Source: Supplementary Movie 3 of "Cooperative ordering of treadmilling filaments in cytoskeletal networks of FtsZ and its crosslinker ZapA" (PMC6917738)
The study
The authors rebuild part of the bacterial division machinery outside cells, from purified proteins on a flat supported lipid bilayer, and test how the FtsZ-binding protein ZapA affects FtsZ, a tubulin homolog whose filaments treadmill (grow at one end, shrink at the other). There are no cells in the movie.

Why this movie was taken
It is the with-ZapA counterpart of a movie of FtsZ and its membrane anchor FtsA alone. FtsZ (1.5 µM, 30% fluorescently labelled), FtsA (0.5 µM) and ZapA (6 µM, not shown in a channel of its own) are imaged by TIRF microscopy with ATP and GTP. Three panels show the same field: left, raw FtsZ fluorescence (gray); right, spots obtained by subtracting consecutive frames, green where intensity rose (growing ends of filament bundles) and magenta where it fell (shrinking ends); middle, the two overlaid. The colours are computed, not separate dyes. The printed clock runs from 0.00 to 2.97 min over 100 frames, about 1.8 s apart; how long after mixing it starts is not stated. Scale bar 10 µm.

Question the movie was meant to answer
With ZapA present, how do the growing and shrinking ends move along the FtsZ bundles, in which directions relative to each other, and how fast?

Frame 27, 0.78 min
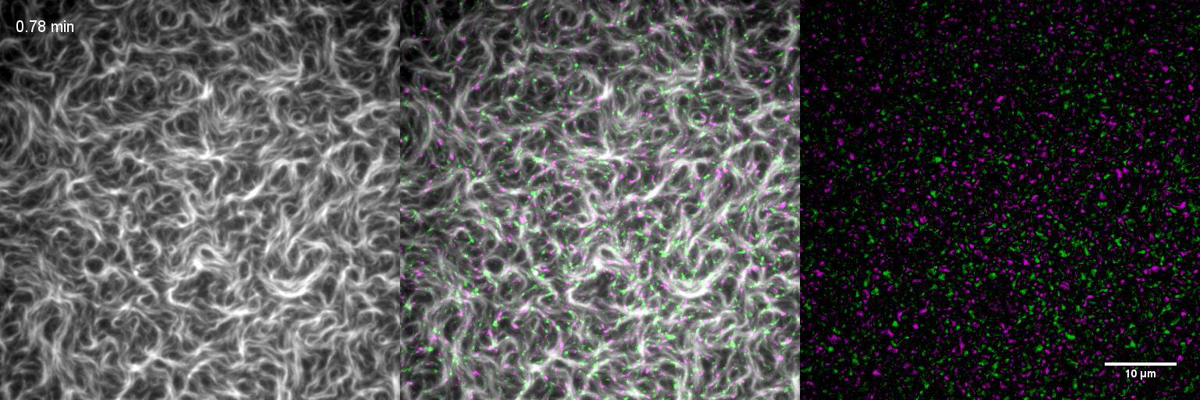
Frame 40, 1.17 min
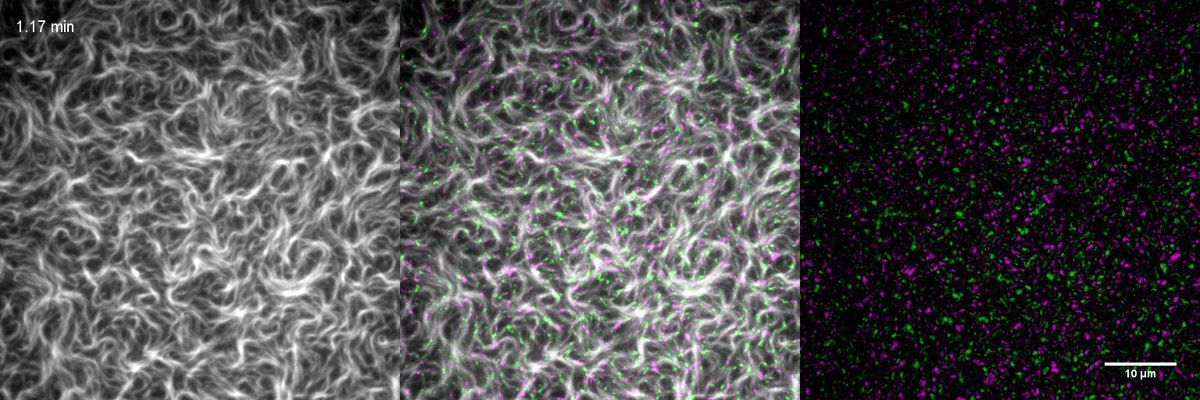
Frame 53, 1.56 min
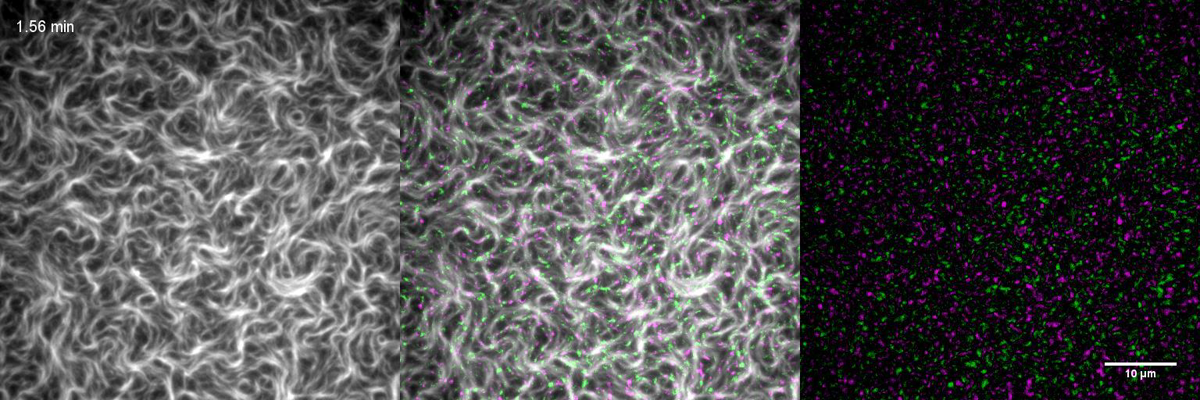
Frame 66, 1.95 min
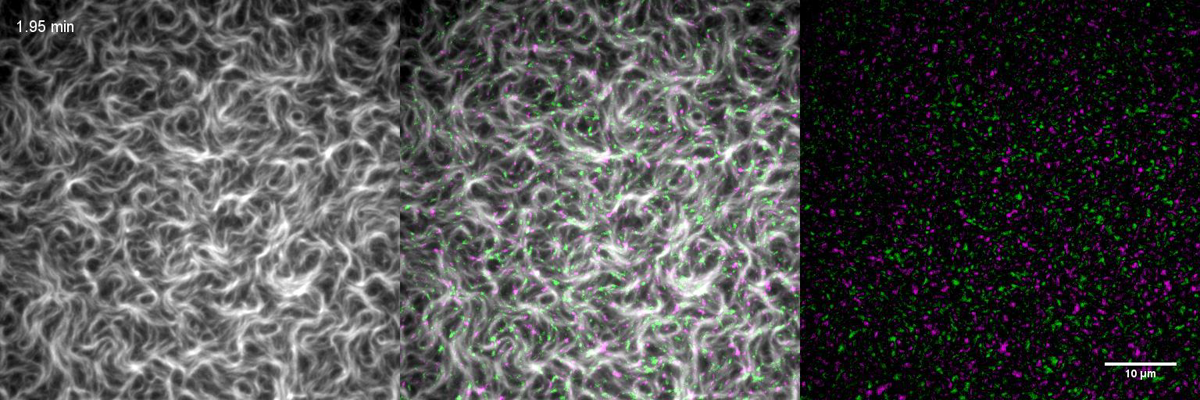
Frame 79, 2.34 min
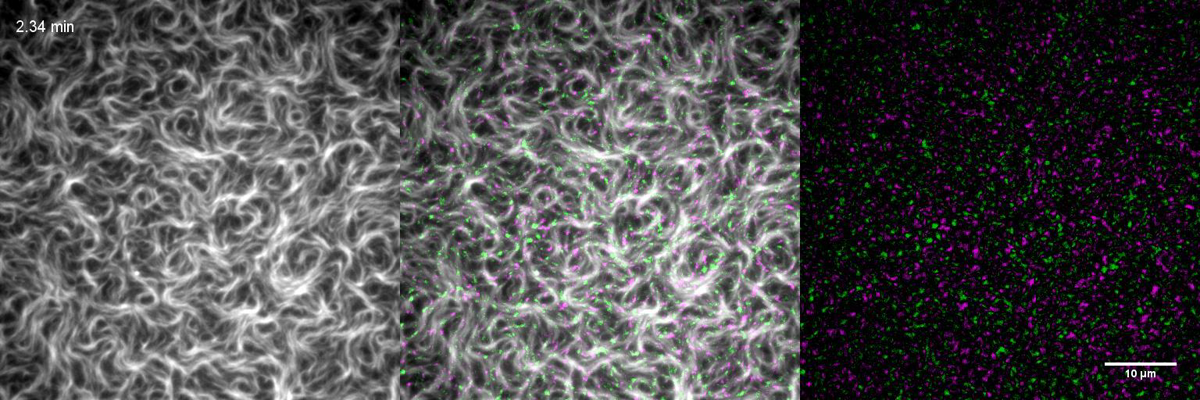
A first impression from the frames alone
Small rings carry one direction of treadmilling, the large loop carries both. Tracked ends ran one way on the two small rings (9 of 10 and 28 of 37) but divided evenly on the broad loop (88 and 87). Small closed bundles may sort filaments by polarity, because a filament of intrinsic handed curvature fits a tight ring in one sense only, while a wide ZapA-linked loop can hold antiparallel filaments. This suggests a curvature threshold between polar and mixed bundles. Only three structures were compared, so the size dependence is inference.

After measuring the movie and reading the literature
Ring size does not clearly set filament polarity
Two small FtsZ rings do carry mostly clockwise treadmilling while a broad loop carries both directions in this three-minute clip, but 116 rings in the same field show no clear dependence on size, and the longer parent movie shows that broad loop later running about 70% clockwise.

First, what is missing: ring polarity against size was tested in only one ZapA field, my automatic ring list includes some holes between bundles, and image orientation is uncalibrated.

FtsZ filaments treadmill along a membrane, so the direction in which growing and shrinking ends move reports filament polarity. The first reader saw two small rings running one way and a broad loop running both ways, and proposed that tight curvature sorts polarity.

The observation holds for 3 of 3 structures. From frame 27, ring A is 7 clockwise to 1, ring B 26 to 2, loop C 69 to 63. Ring B is also plain in the raw kymograph; ring A is weak there.

The interpretation does not hold beyond them. Over 116 rings, polarity has no significant dependence on diameter (-0.16, p = 0.086). Of 17 rings under 2.2 µm, three are strongly clockwise, two strongly counter-clockwise and three even; 3 of 20 above 3.5 µm are strongly one-way. Against my reading, those 17 are on average more polar than larger ones, and agreement between very close tracks rises weakly with curvature, so a small size effect stays open. Loop C is unremarkable: 82% of random annuli of its size are at least as uneven.

The most telling test was the parent recording. Movie 3 is frames 120-220 of the ZapA half of Movie 1. Followed onward, loop C changes from 84/77 to 121/49 and 151/67 clockwise, matched by 0.5% and 3% of random annuli. The loop's evenness thus belonged to those minutes. It is one loop, examined after the fact; sorting and replacement by neighbouring bundles cannot be separated.

Handedness is the better lead. Without ZapA, ends turn counter-clockwise on screen in 2 of 2 recordings (39-44% clockwise), and rings near 1 µm are about 3:1 counter-clockwise. With ZapA the bias is near zero in the Movie 3 field and in Movies 6 and 7 (47-54%). Two measurements disagree with a clean loss: Movie 6 keeps a weak bias on tight paths, and ZapA rings lean clockwise (14 of 20 strong rings). The cause was not tested.

Published work already links chiral filament curvature to polar rings and straightening to their loss (PMC10709145). The source paper argues for parallel bundles and plots unsigned curvature; in the parts I read there are no per-ring counts or handedness. I conclude that the counts are real, the size rule is not established, and patchy, slowly changing polarity is the likeliest account of this field (about 75%).

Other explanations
(1) Handed curvature with a size threshold in ZapA bundles (first reader): about 10%. For: A and B share a sense; strong rings lean CW, 14 of 20 (my binomial p about 0.12), per window 20 of 25 but with repeats, and ring-associated tracks lean CW (662/501); without ZapA rings of about 1 µm are handed and larger ones even (25/79 and 27/80 CW/CCW). Against: small CCW and even rings; no curvature trend in turning bias with ZapA; the lean is opposite, on screen, to the no-ZapA rings; loop C later one-way. (2) Selection and geometry, part of the best explanation: about 70% contributes. Random circles alone drop from 0.131 (2.5 µm) to 0.038 (5.6 µm) in polarity squared, though they do not rise again at 1.5-2.1 µm. (3) Slow polarity sorting of loop C: about 35%. One loop, windows chosen after seeing the counts, and its shape rounds up meanwhile, so replacement by neighbouring bundles is not excluded. (4) Tracking noise made C look even: about 5%; the same data give B 26/2.

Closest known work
Nearest: PMC10709145 (opened, passages): FtsZ on FtsA bilayers; single filaments follow paths of 1.16 ± 0.35 µm diameter, heavily biased clockwise; chiral rings at intermediate density vanish as filaments straighten at high density; straighter, less chiral filaments sort polarity less in simulation. Same: curvature and chirality underlie polar rings and straightening removes them. Differs: density or mutation instead of ZapA. Left as new: only a weaker turning bias with ZapA and one loop changing from even to one-way. PMC5979038 (opened, passages): FtsZ-YFP-mts vortices rotate clockwise, reversed by moving the anchor; no FtsA, no ZapA. PMC6917738: source, opened. PMC11473364 and PMC12216130: abstracts only (treadmilling aligns filaments by dissolving misaligned ones; ZapA-FtsZ ladder with an antiparallel FtsZ double filament).

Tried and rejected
An automatic centre-tracker lost ring A; its centre was then set by eye. A loose detector returned 952 'rings', mostly dark holes; the stricter score still admits holes between bundles, which dilutes any true ring effect. Pair agreement in loosely detected rings was barely above random centres. Local antiparallel mixing in loop C: a first estimate was 0.47 (n 32); the standard one was 0.68 (n 37) against 0.64 ± 0.08 for random annuli, so not established either way. The authors' ZapA spots in Movie 7 gave few long tracks (539 and 207); its raw panel worked. Missing: a hand-verified ring census in independent ZapA fields, and a calibrated image orientation.

